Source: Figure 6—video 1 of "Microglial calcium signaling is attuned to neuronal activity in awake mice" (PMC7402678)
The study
The authors use two-photon imaging through a chronic cranial window over somatosensory cortex of awake, head-restrained mice to ask whether microglial calcium depends on neuronal activity.

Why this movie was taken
It belongs to the chemogenetic experiments. Microglia express the cytosolic calcium sensor GCaMP6s (brighter when calcium rises); a weak constant eYFP signal in the same cells is collected in the same channel. Nearby CaMKIIa excitatory neurons carry, by virus, a DREADD receptor activated by the drug CNO (injected i.p.): Gi (hM4D), used to lower neuronal activity, or Gq (hM3D), used to raise it. Neurons are not shown. Labels give the system and condition: first frame Baseline (Gi), last frame CNO, 5.0 m/k (presumably mg/kg) (Gq). False colour, apparently dark blue (low) to yellow-white (high). Layer I, 55–75 µm deep, acquired at 1 frame/s; playback sampling is not stated. The printed clock (apparently h:min:s) probably restarts or jumps between segments. Scale bar 20 µm.

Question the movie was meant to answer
Does microglial calcium differ between baseline and after CNO in each system, and if so, where in the cells and how?

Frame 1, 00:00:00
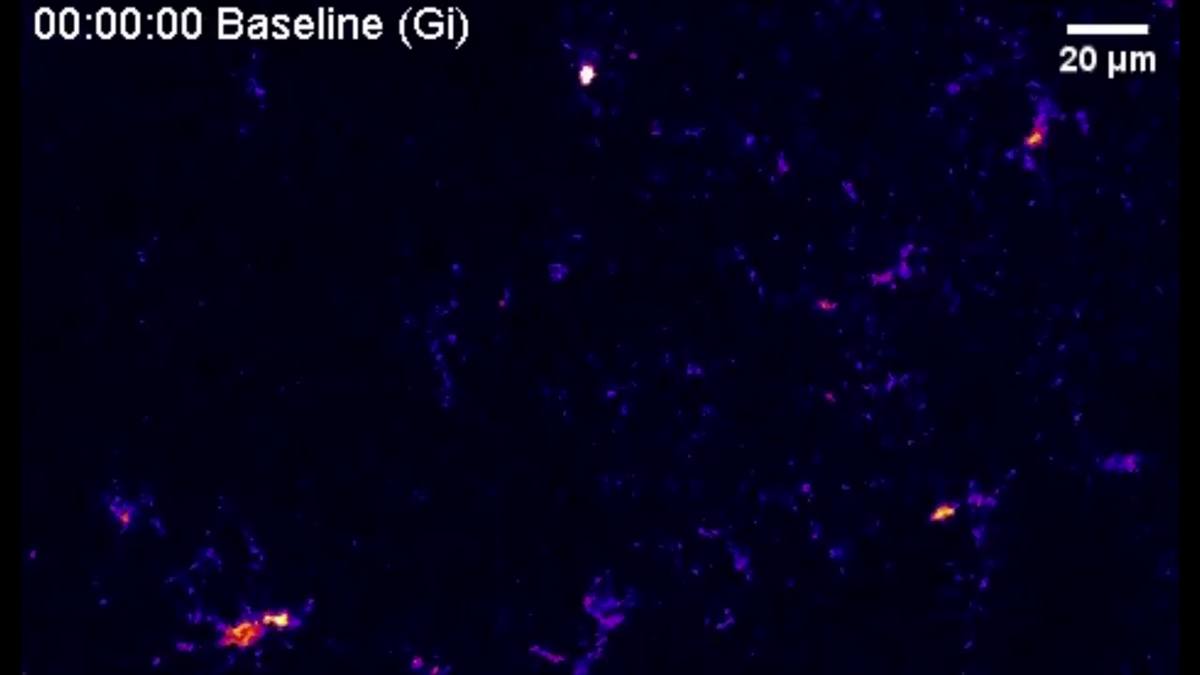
Microglia, the brain's resident immune cells, tile layer I of the cortex, each with a small soma and fine branches that continually survey synapses and neuronal processes. They are not electrically excitable like neurons. In other work, their cytosolic calcium rises mainly when surface receptors, such as purinergic P2Y receptors sensing ATP or ADP, release calcium from internal stores, with some entry across the membrane. Such signals are reported to be infrequent in the undisturbed brain and common after injury. The experiment asks whether ordinary neuronal activity also sets this calcium: CNO will quiet excitatory neurons through Gi or drive them through Gq, while GCaMP6s reports from the microglia.

Here no CNO has been given, so the Gi-expressing neurons should be near their normal activity, and the microglia look mostly quiet. Most of the network shows only as faint, broken stretches of process, probably eYFP plus resting GCaMP6s, cut where branches leave the focal plane. A few compact sites, several micrometres to roughly 20 µm across, are much brighter while neighbouring stretches stay dim, which suggests local calcium elevation rather than a field-wide rise. Some could instead be somata or thick branches holding more fluorophore, or autofluorescent material; one frame cannot tell a transient from constant brightness.

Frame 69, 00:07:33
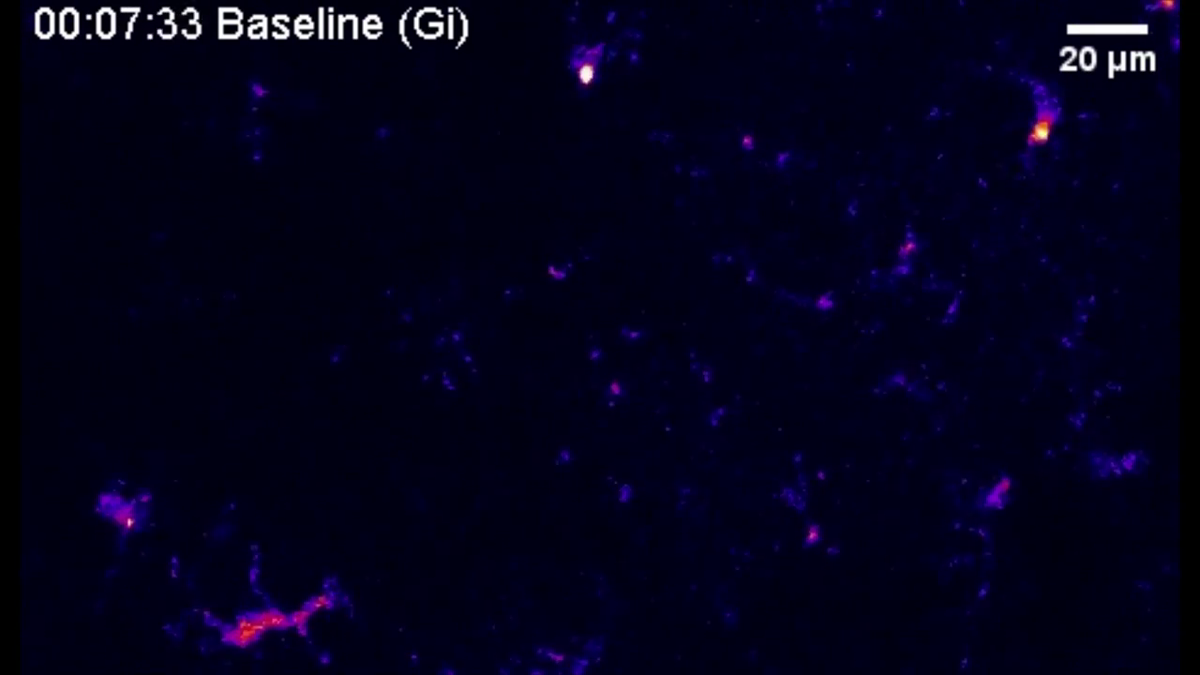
Baseline microglial calcium stays local and uncoordinated: over seven and a half minutes without CNO, individual sites change independently and no rise sweeps the field. One small process site in the lower right is bright at the start, declines steadily through the first minute and a half and is gone by about 2:00. That fits a slow calcium transient ending as calcium is pumped back into stores or out of the cell, although a motile tip leaving the focal plane would look similar. At 6:47 three spots along a process in the right half flash together over roughly 15 µm and are dim again within seconds, a brief release confined to one stretch.

The large lower-left microglia keeps surveying while its calcium stays high: its branch tip reaches about 10 µm further out by 4:33, and its brightest segment slides a few micrometres along the same branch. That segment is still bright at 7:00, when an opposite branch of the cell also brightens, and both are dim by 7:33. Extension therefore came well before the dimming, and movement and calcium change are hard to separate here. The compact spot at the top stays bright throughout, making a soma, dense fluorophore or autofluorescence more likely there than a brief transient.

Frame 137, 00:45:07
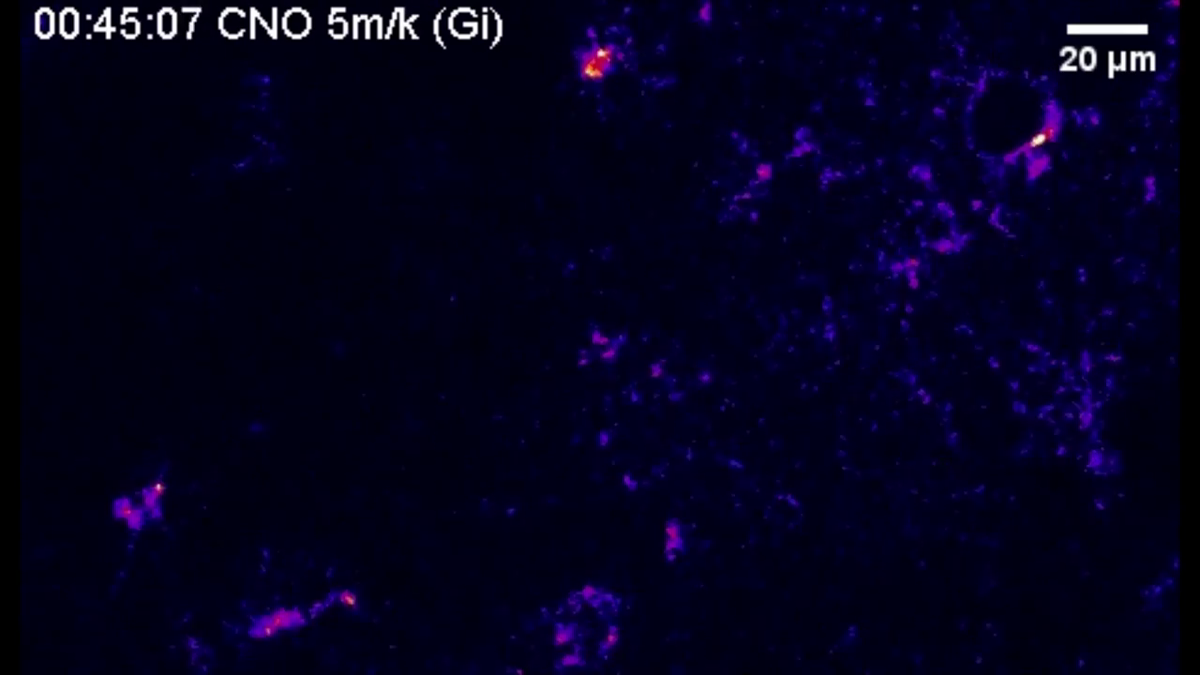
Baseline calcium stays local up to 14:53, but three sites are active together near 8:40. A process site in the right half flares at about 8:30, settles to a level still above its start, and flares again near 12:25. An outer branch of the lower-left microglia brightens for about 20 s, and a short process at the bottom edge stays bright for over a minute, the largest baseline event. Their different durations suggest separate release and clearance in each branch; they lie far apart and most of the network stays dim, so any coordination is limited.

By 45:07, after a gap of about 30 minutes, CNO should be quieting the Gi-expressing neurons. Many more fine process stretches are visible on the right, some forming a ring about 20 µm across, perhaps around a vessel, whose edge was already traced at baseline. They are mostly only moderately bright, an arbor now shows at the bottom edge, and the lower-left microglia has lost most of the brightness of its thick body. Branches may have extended, as reported elsewhere when activity falls, or resting calcium may have risen; because thick structures changed too, a small focal shift could also contribute. This single moment cannot show whether transients became more frequent.

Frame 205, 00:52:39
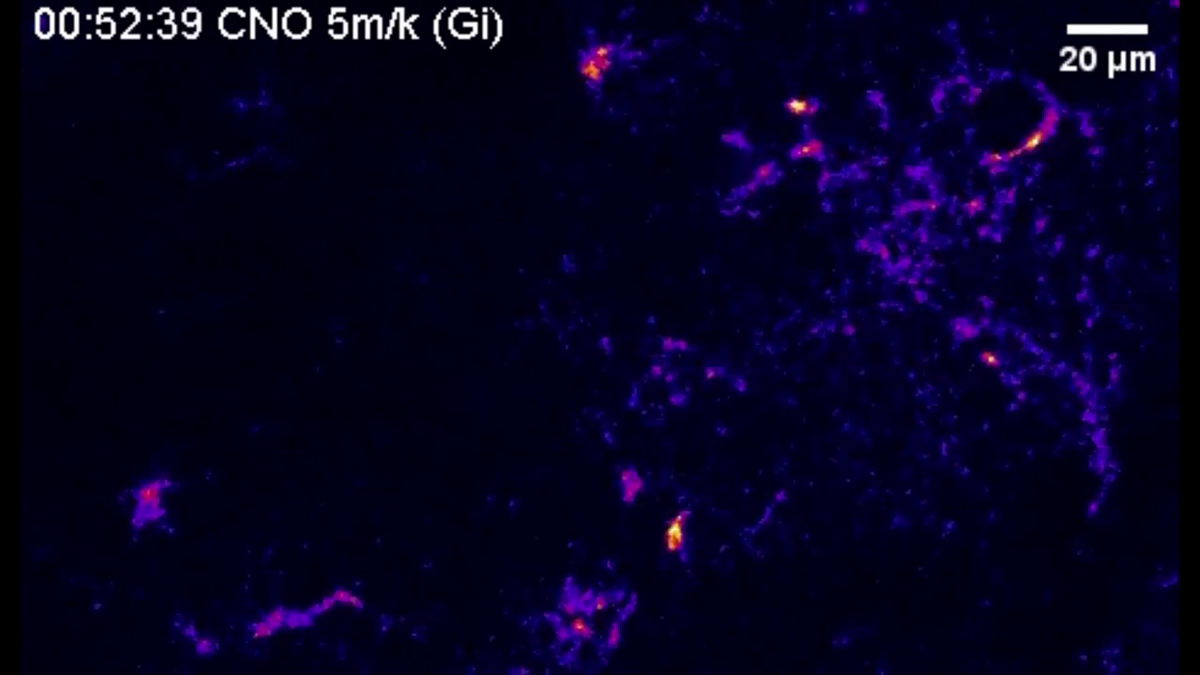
With the Gi-expressing neurons presumably quieted by CNO, microglial processes now produce calcium transients larger than any seen at baseline. The ring and a neighbouring branch flare for about 10 s at 46:30, and processes just below the ring brighten from about 47:20. From 48:00 hotspots appear around the ring's edge, then below it, until by 48:20 the ring and branches across roughly 50 µm, about the territory of one microglia, are strongly raised. The rise dips near 48:40, returns at 48:50 and ends by 49:00. Structures elsewhere do not dip with it, so repeated calcium release and clearance in probably one cell's arbor explain this better than a focal shift.

Other sites act at different times. A branch at the right is bright from about 49:47 to 50:27, sites left of the ring from about 52:07, and a small lower-centre process at 52:39. The arbor at the bottom edge flares at about 50:35, 51:40 and 52:15, with hotspots in different branches each time. Calcium therefore rises mainly in processes and asynchronously. Reduced activity may favour this by altering transmitter or purine tone: in other work microglial calcium rises in sleep, partly through lower noradrenaline [PMC10849959], yet blocking neuronal firing on the cortex reduced process events [PMC12772526]. The trigger is not visible here.

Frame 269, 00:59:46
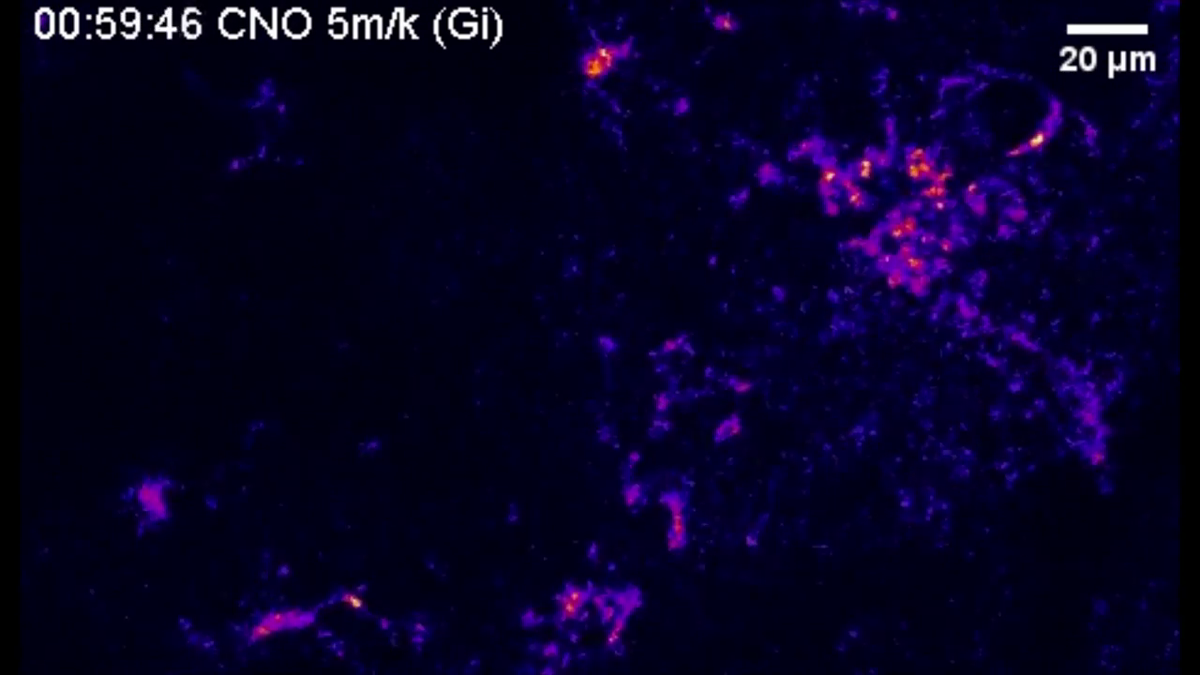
With the Gi-expressing neurons presumably still quieted, several parts of the microglial network fire brief calcium rises repeatedly, and a second multi-branch event appears. The lower-centre process is bright until about 54:30, flares again near 55:13, 55:45 and 56:15, and most strongly from 57:40 to 58:00. From about 56:10 to 57:30 the bottom-edge arbor keeps one or more branches high, the bright site shifting between them, so release recurs within one cell. Sites left of the ring also flare several times, out of step with the others.

A process patch just below the ring is raised from 58:00 to 58:53, joined near 58:35 by a long branch running away from it. The centre of the neighbouring cluster brightens at about 59:30, eases, and at 59:46 processes across roughly 40 µm brighten together at many hotspots. The ring does not join in, unlike at 48:52, so a different part of the same arbor, or another cell, was probably recruited. Shared receptor drive releasing calcium from stores in many branches could explain this, but whether the earlier patch triggered it cannot be told.

Fine branches change shape throughout, so motility or focus contributes. The compact top structure and ring spot stay bright, and much of the left field stays quiet.

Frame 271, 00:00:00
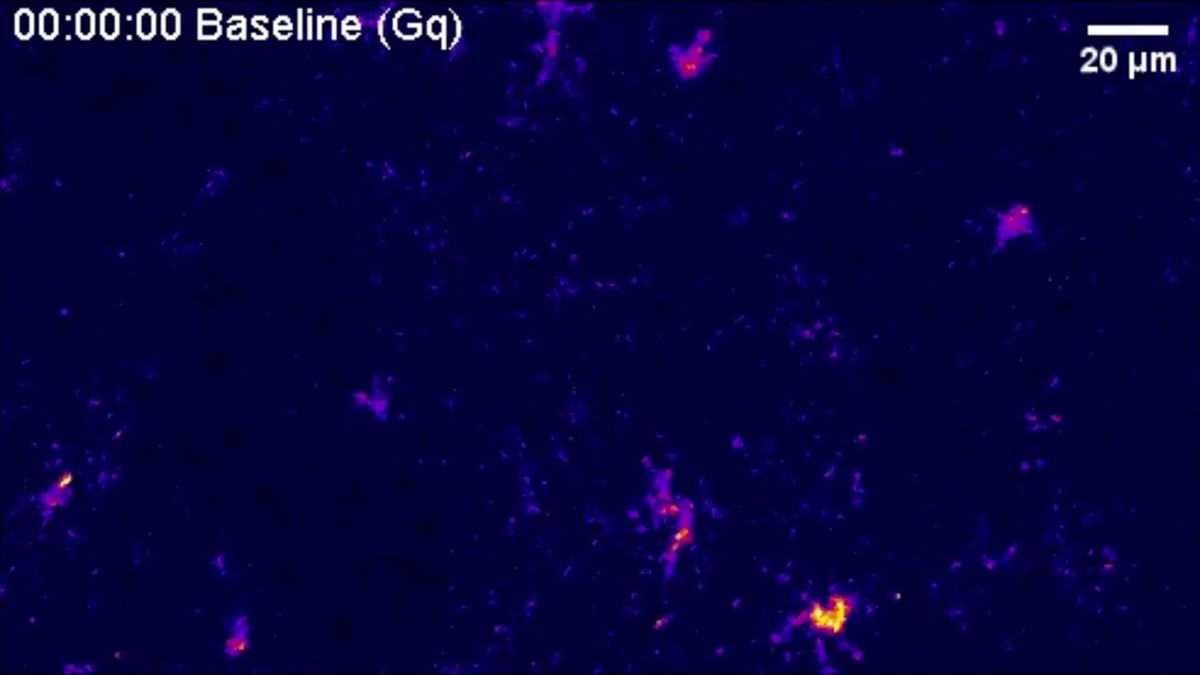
The second multi-branch calcium event in the Gi field is already ending. Within about 7 s, most hotspots below the ring dim by 59:53, while one patch near the ring stays high and a site on the cluster's lower edge brightens. Cytosolic clearance probably outpaces release in most branches while a few sites remain active. Surveying processes usually move only a few micrometres per minute, so motility cannot easily explain so broad a drop. The ring's bright spot persists, which argues against a large focal loss, though small shifts remain possible.

The movie then turns to a different field, with Gq-expressing neurons before CNO, so this is not a continued decline. Microglia again look mostly quiet: compact cell bodies with short branches stand out, and their fine arbors are faint and broken. One cell near the bottom is much brighter at its centre than in its radiating processes; calcium elevation or dense fluorophore could explain this. This frame is the reference for raised neuronal activity, but cannot show transient frequency, and brightness may not be comparable between fields.

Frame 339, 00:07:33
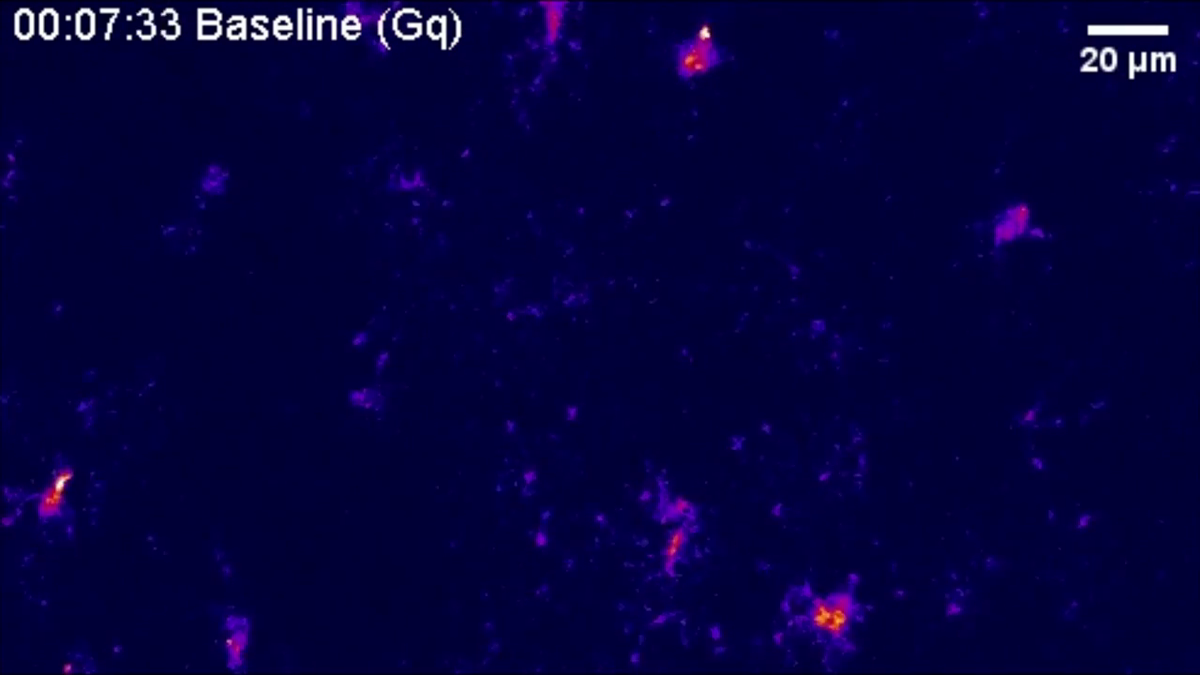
Microglial calcium stays low and local in the Gq field before CNO. Over seven and a half minutes no cell shows an arbor-wide rise like those seen in the Gi field after CNO, and the fine processes stay faint, with flickering spots close to the noise and no net change in how much of the arbor is visible.

The branched microglia at lower centre fluctuates: its bright segment fades by about 1:30, is back near 2:07, fades again by 5:00 and is raised at 6:20, while the cell keeps roughly the same outline. These could be small, local calcium rises, though slight focus shifts remain possible.

The brightest cell, near the bottom, keeps a bright centre through 6:20 and is only modestly dimmer at 7:33, so high fluorophore content or sustained calcium is more likely than a brief transient. One of its short branches brightens at its end near 2:07 and is soon dim, a probable process transient, and the branches change shape, probably through surveillance. The small spot on the far-left cell brightens gradually over the whole interval, and the one on the top cell persists; dense or autofluorescent material such as lysosomes may contribute, but slow calcium change is not excluded.

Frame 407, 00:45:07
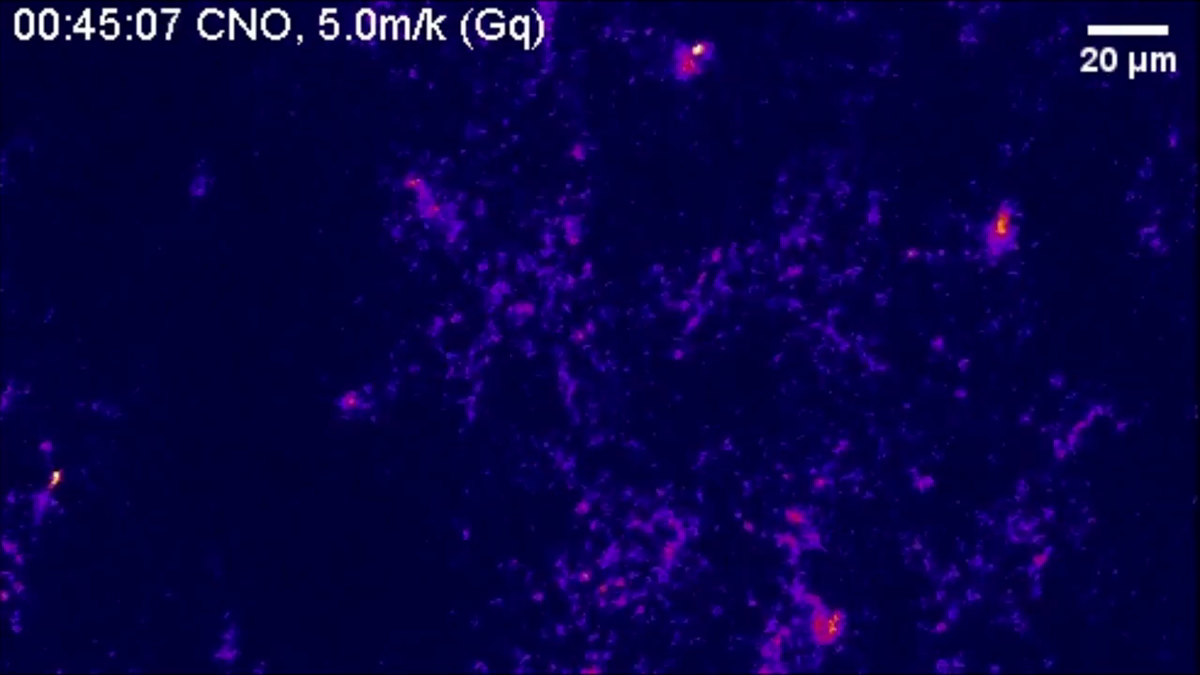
Baseline microglia stay mostly quiet to 14:53, then, with Gq-expressing neurons presumably driven by CNO, signal is raised in the fine processes. Before CNO the clearest event is local: a short process beside the brightest cell flares near 9:40 for about 15 s, and a small process site left of the lower-centre cell is raised from about 9:13 to 10:13. Over the last two minutes more fine branches become visible around lower centre and the brightest cell regains signal, so process signal was already creeping up without drug.

At 45:07, after a 30-minute gap, many fine stretches and hotspots are visible across the centre and right, probably spanning several cells' territories, while much of the left stays quiet. The step from 14:53 is far larger than the late baseline creep. The far-left cell body is dimmer, the right-hand one somewhat brighter, and the lower-centre cell has lost its bright segment among a mesh of branches.

Active neurons may release ATP and glutamate; ATP and its product ADP could engage microglial P2Y receptors, raising process calcium and attracting branches. Extension or a focal shift could also reveal this mesh, as some somata changed. A similar spread appeared after CNO in the Gi field, so the direction of neuronal change may not matter, and one moment cannot separate resting calcium from transients.

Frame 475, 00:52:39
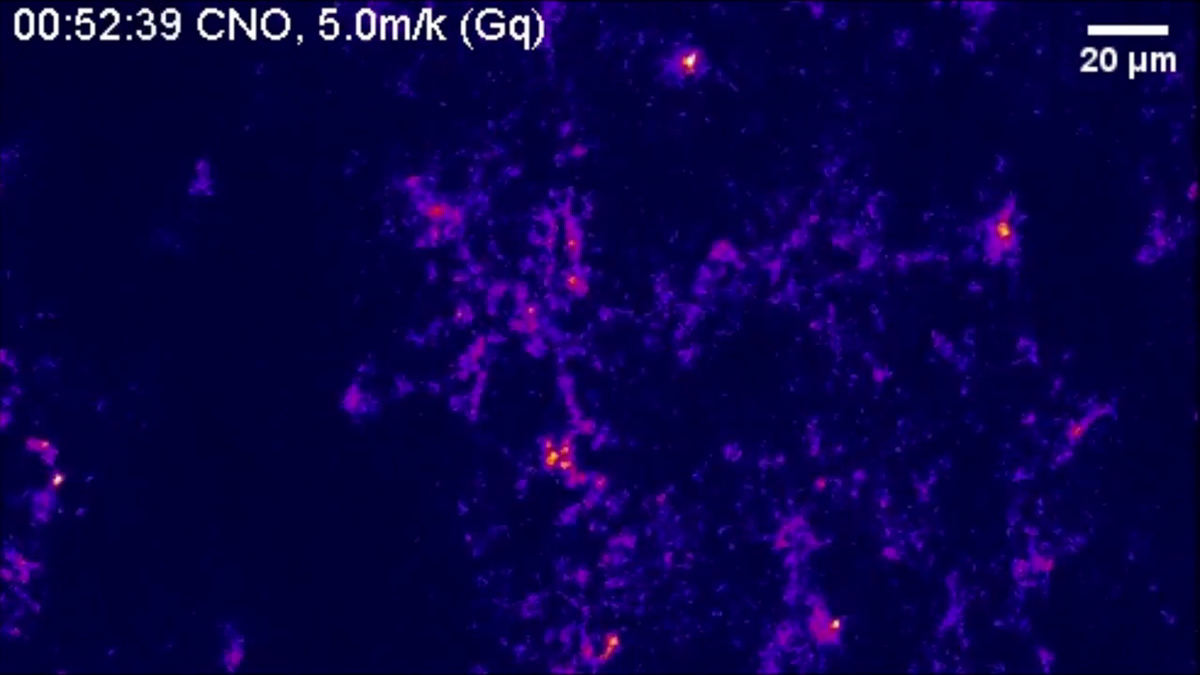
With Gq-expressing neurons presumably driven by CNO, microglial processes now fire brief calcium rises at many places and times, most confined to stretches of 10 to 20 µm. A patch in the lower-centre mesh flares at 45:50, and a central descending branch over roughly 15 µm at 47:39. A neighbouring central patch then fires repeatedly, at about 49:07, 51:20 and 52:07, each time dimming within seconds. Many hotspots among the upper-left cell's branches rise near 50:20, a branch on the right at 50:53, and at 52:39 a cluster just below the descending branch. That cluster is down within about 7 s while its processes remain visible, so local calcium release is likelier than a process arriving, though movement may contribute.

The sites fire out of step and no event here spans a whole arbor, which suggests local receptor activation, perhaps by ATP or ADP from nearby active synapses or astrocytes, with store release confined to short stretches. Repeated firing of one patch suggests a recurring source or a sensitised branch. The upper-left cell rises modestly at 46:20, but other compact bodies change little. The mesh persists and slowly thickens, so its appearance was not a momentary transient; extension, focus and raised resting calcium remain possible.

